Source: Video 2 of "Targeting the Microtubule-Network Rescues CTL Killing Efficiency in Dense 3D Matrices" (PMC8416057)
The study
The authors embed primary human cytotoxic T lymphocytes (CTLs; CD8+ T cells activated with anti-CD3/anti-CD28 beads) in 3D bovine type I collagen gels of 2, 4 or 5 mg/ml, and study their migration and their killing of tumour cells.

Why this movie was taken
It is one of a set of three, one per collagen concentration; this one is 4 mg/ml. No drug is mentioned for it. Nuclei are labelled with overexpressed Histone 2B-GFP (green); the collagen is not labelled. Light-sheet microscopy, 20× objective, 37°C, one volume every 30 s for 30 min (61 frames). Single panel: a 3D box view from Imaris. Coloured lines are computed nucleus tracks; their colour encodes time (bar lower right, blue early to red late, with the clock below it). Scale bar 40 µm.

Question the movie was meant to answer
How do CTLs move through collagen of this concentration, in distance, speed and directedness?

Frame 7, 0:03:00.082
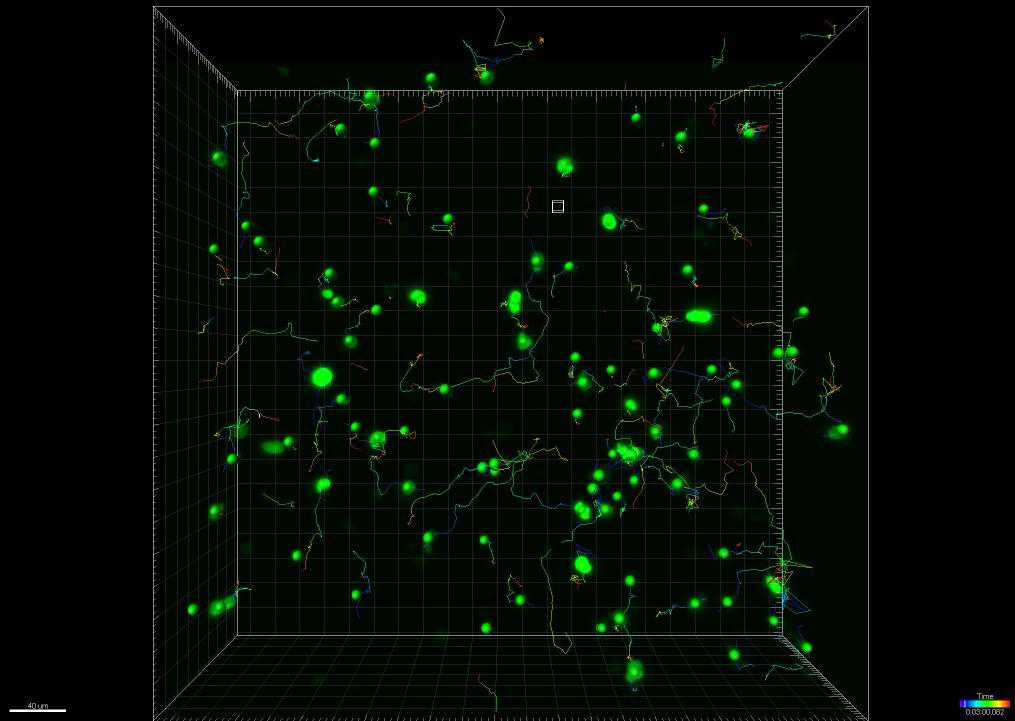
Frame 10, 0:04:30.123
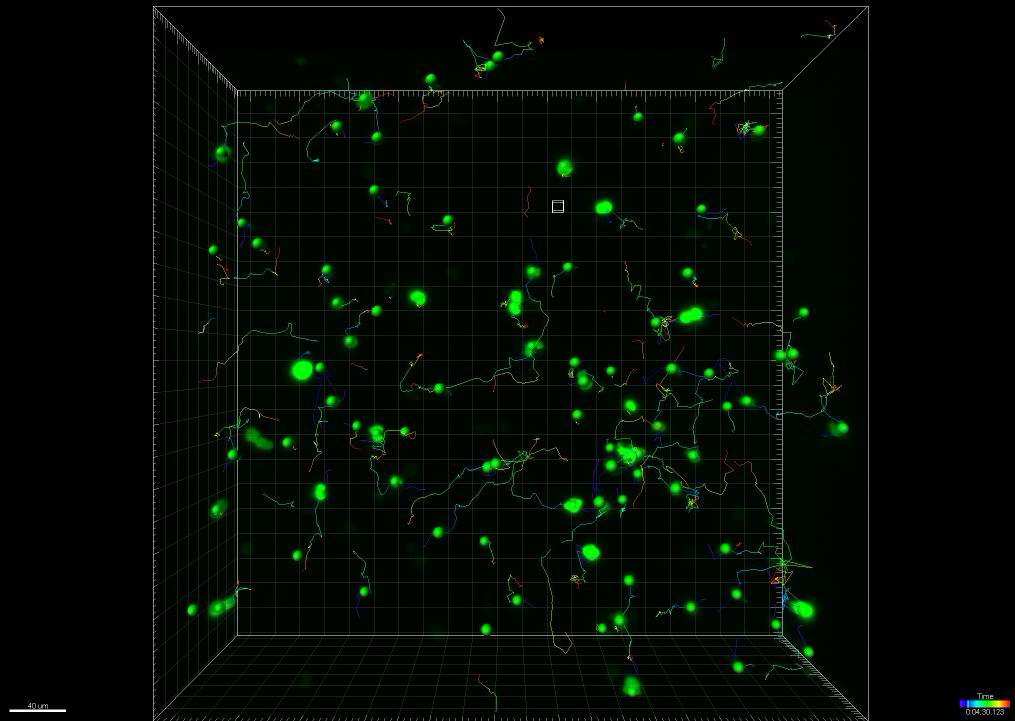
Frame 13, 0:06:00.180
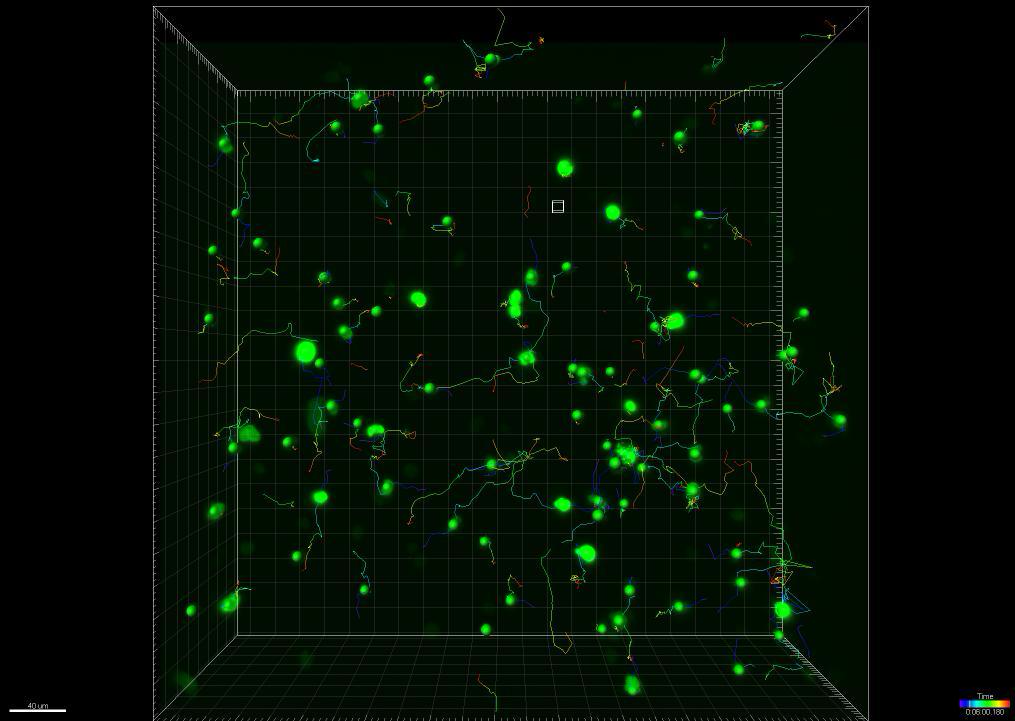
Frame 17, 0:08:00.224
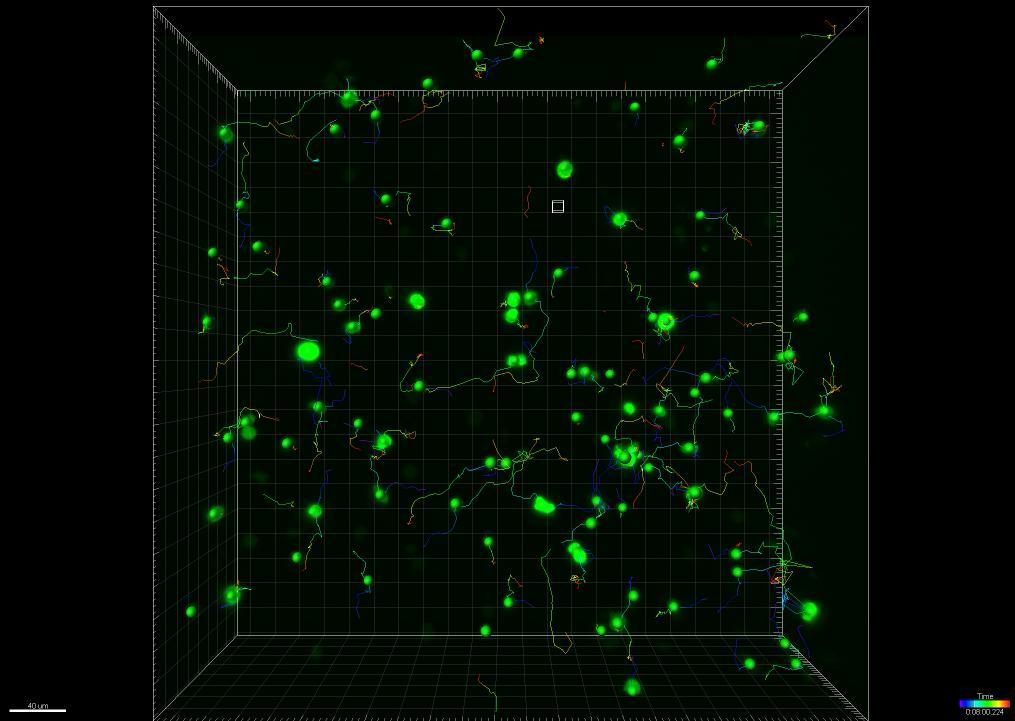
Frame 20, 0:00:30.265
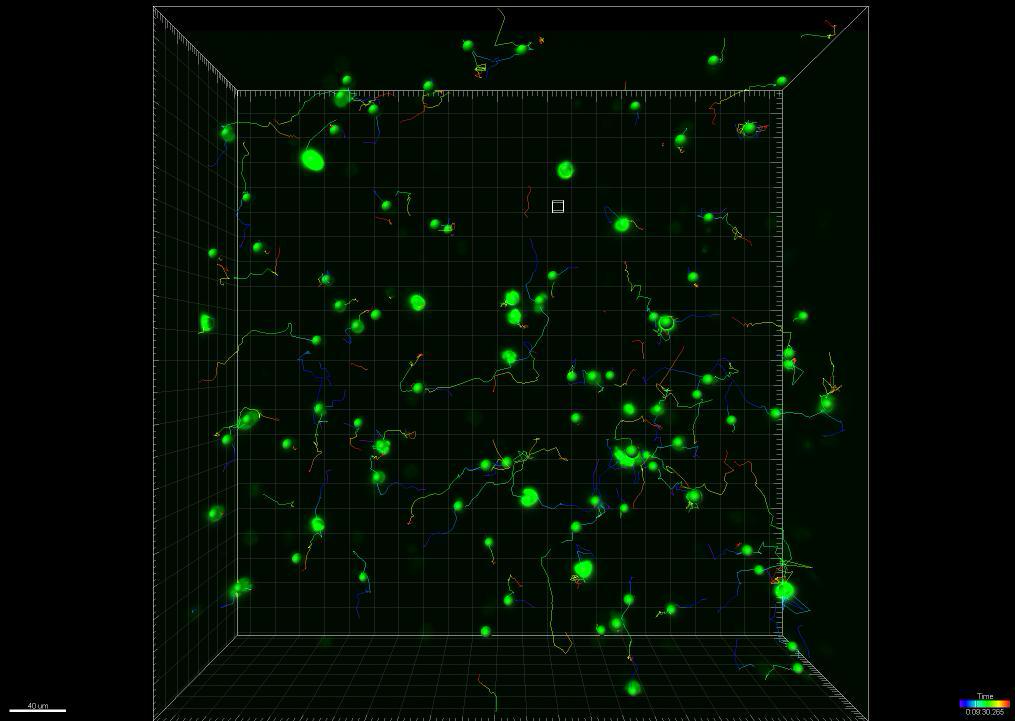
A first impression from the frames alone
Bright bodies shift far faster than crawling, in separate jumps, always up the same axis of the gel. Seen: the largest body moves about 30 µm in one interval (frames 6-7). A similar body then appears about 140 µm further up between frames 17 and 18, with almost no sideways change, and glides on upward until it is lost at frame 31. A second body shifts about 150 µm up the gel by frame 54, then slows. Neighbouring nuclei hardly move, so the gel did not shift. Established: T cells crawl at up to roughly 10-20 µm/min, so crawling is excluded if each body is one object. Many light-sheet instruments mount the sample in a vertical capillary, so one image axis often lies along gravity. Inference: large, weakly anchored cells or clumps hang on fibres, then slip and sediment or float through large pores or a crack. If so, size and loss of anchorage would decide who slips, and such tracks would inflate measured migration speeds. Two different objects seen in turn remain possible.

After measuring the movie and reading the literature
Loose bodies hop passively along one gel axis
In one of three films, two bright bodies in or beside the collagen suddenly shift 30 to 135 µm in the same direction within half a minute while their neighbours stay put, which is too fast for crawling and is probably passive carriage through liquid gaps in a gel that was itself drifting.

What cannot be tested comes first. The film does not show gravity, flow, collagen, depth or whether these bodies are alive. The cause of the jumps is therefore inference.

The jumps themselves are real. Two bodies make four steps, all up the picture, in one of three comparable movies. The largest body steps 30 µm between frames 6 and 7, rests, then steps about 135 µm between frames 17 and 18 with almost no sideways change. Its brightness and size roughly match before and after. A second body is caught part-way: 108 µm, then 52 µm, across frames 52-54. Neighbouring nuclei shift by at most a pixel.

Supporting evidence lies in dim objects that appear for one frame as streaks. Of eight unrelated streaks, seven lie near the same axis and one does not; one of the seven is marginal. The other two movies contain none, and a test with pasted streaks shows that the detector would have found them.

The preparation offers a likely context. The edge of the imaged background climbs about 90 pixels through the box, as expected if the sample slid roughly 60 µm and was re-aligned by software. Movie 1 shows a little of this and Movie 3 none, though three movies cannot establish a link. A related paper with the same preparation corrected drift in Imaris. The three larger steps are at least five times faster than the fastest T cell plotted, the largest over ten times, and the bodies are far wider than the pores plotted for 4 mg/ml gel. They must therefore travel through liquid: a crack, a channel or the gel surface.

What pushes them is open. Free settling would give the right speed, but all four steps run against the inferred slide of the gel, so backflow is as likely. The first reader's rule that size decides who slips fails: equally conspicuous bodies stay still.

For the paper the consequence is small. The three steps over 50 µm are not joined by the printed tracks. The 30 µm step is joined, and one passive body is drawn as two tracks drifting at about 0.14 µm/s, above the 4 mg/ml mean of about 0.06. Whether they were filtered out later is unknown. The passages, figures and supplement checked do not mention it.

Verdict: a true observation of passive movement, best treated as a sample-handling artefact and a tracking warning. It is not evidence about T-cell biology.

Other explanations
1. Two different bodies seen in turn: about 10% for A, less for B. For: no raw volumes, saturated signal, A's sum and diameter fall 6-9%, two large bodies counted in frame 25. Against: simultaneous loss and gain of the only body of that size at frames 17-18; B caught midway in frame 53; 4 of 4 steps one way.
2. Registration or drift-correction error: under 3%. Against: neighbours at most 1 px per interval; edge moves at most 13 px per interval against 192 px for the largest jump. Slow gliding of A could partly be a body not carried by the gel, since its direction matches the edge.
3. Motion in depth seen through perspective: under 5% as the whole cause. The depth direction at A's start is nearly horizontal, the jump vertical. The swinging body at the right edge may well be depth motion.
4. Fast active migration, even in a channel: about 2%; more than ten times the fastest plotted CTL for the three large steps.
5. Shaking of unattached bodies by the stage scan: about 10% as the trigger; needs raw plane times.

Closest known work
PMC8831865 (passages opened), nearest: T cells in capillary-set collagen by light-sheet, with sample drift corrected in Imaris and T cells entering channels. Same: preparation, drift, channels. Differs: active crawling; no passive jumps in the passages read.
PMC4334969 (passages opened): warns that drift, fluid flow and sample movement can inflate T-cell mobility or mimic direction. Same: the general warning. Differs: lymph node, tissue-wide drift.
PMC8416057: source, opened. PMC10456911 (not opened): live and dead cells separated by settling in liquid.
Left as new: only that single unanchored bodies can hop in such a gel and be drawn as tracks, a technical note.

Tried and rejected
Whole-gel shift or registration error. Perspective and axial blur. Size and pore size as the rule. A background-edge measurement in a narrow right-hand strip disagreed at the start (row 31, not 101); I rely on the central measure and brightened frames. Video_1's edge is noisy because its background is only about 2 grey levels. In the main movie itself smear recovery was 25-28 of 30, so a few may be missed. Full-width kymographs were too crowded; narrow bands showed the steps. Activation beads as ballast: removed before nucleofection, unlikely, not excluded. Literature searches found no report of such jumps; word search is a weak test.

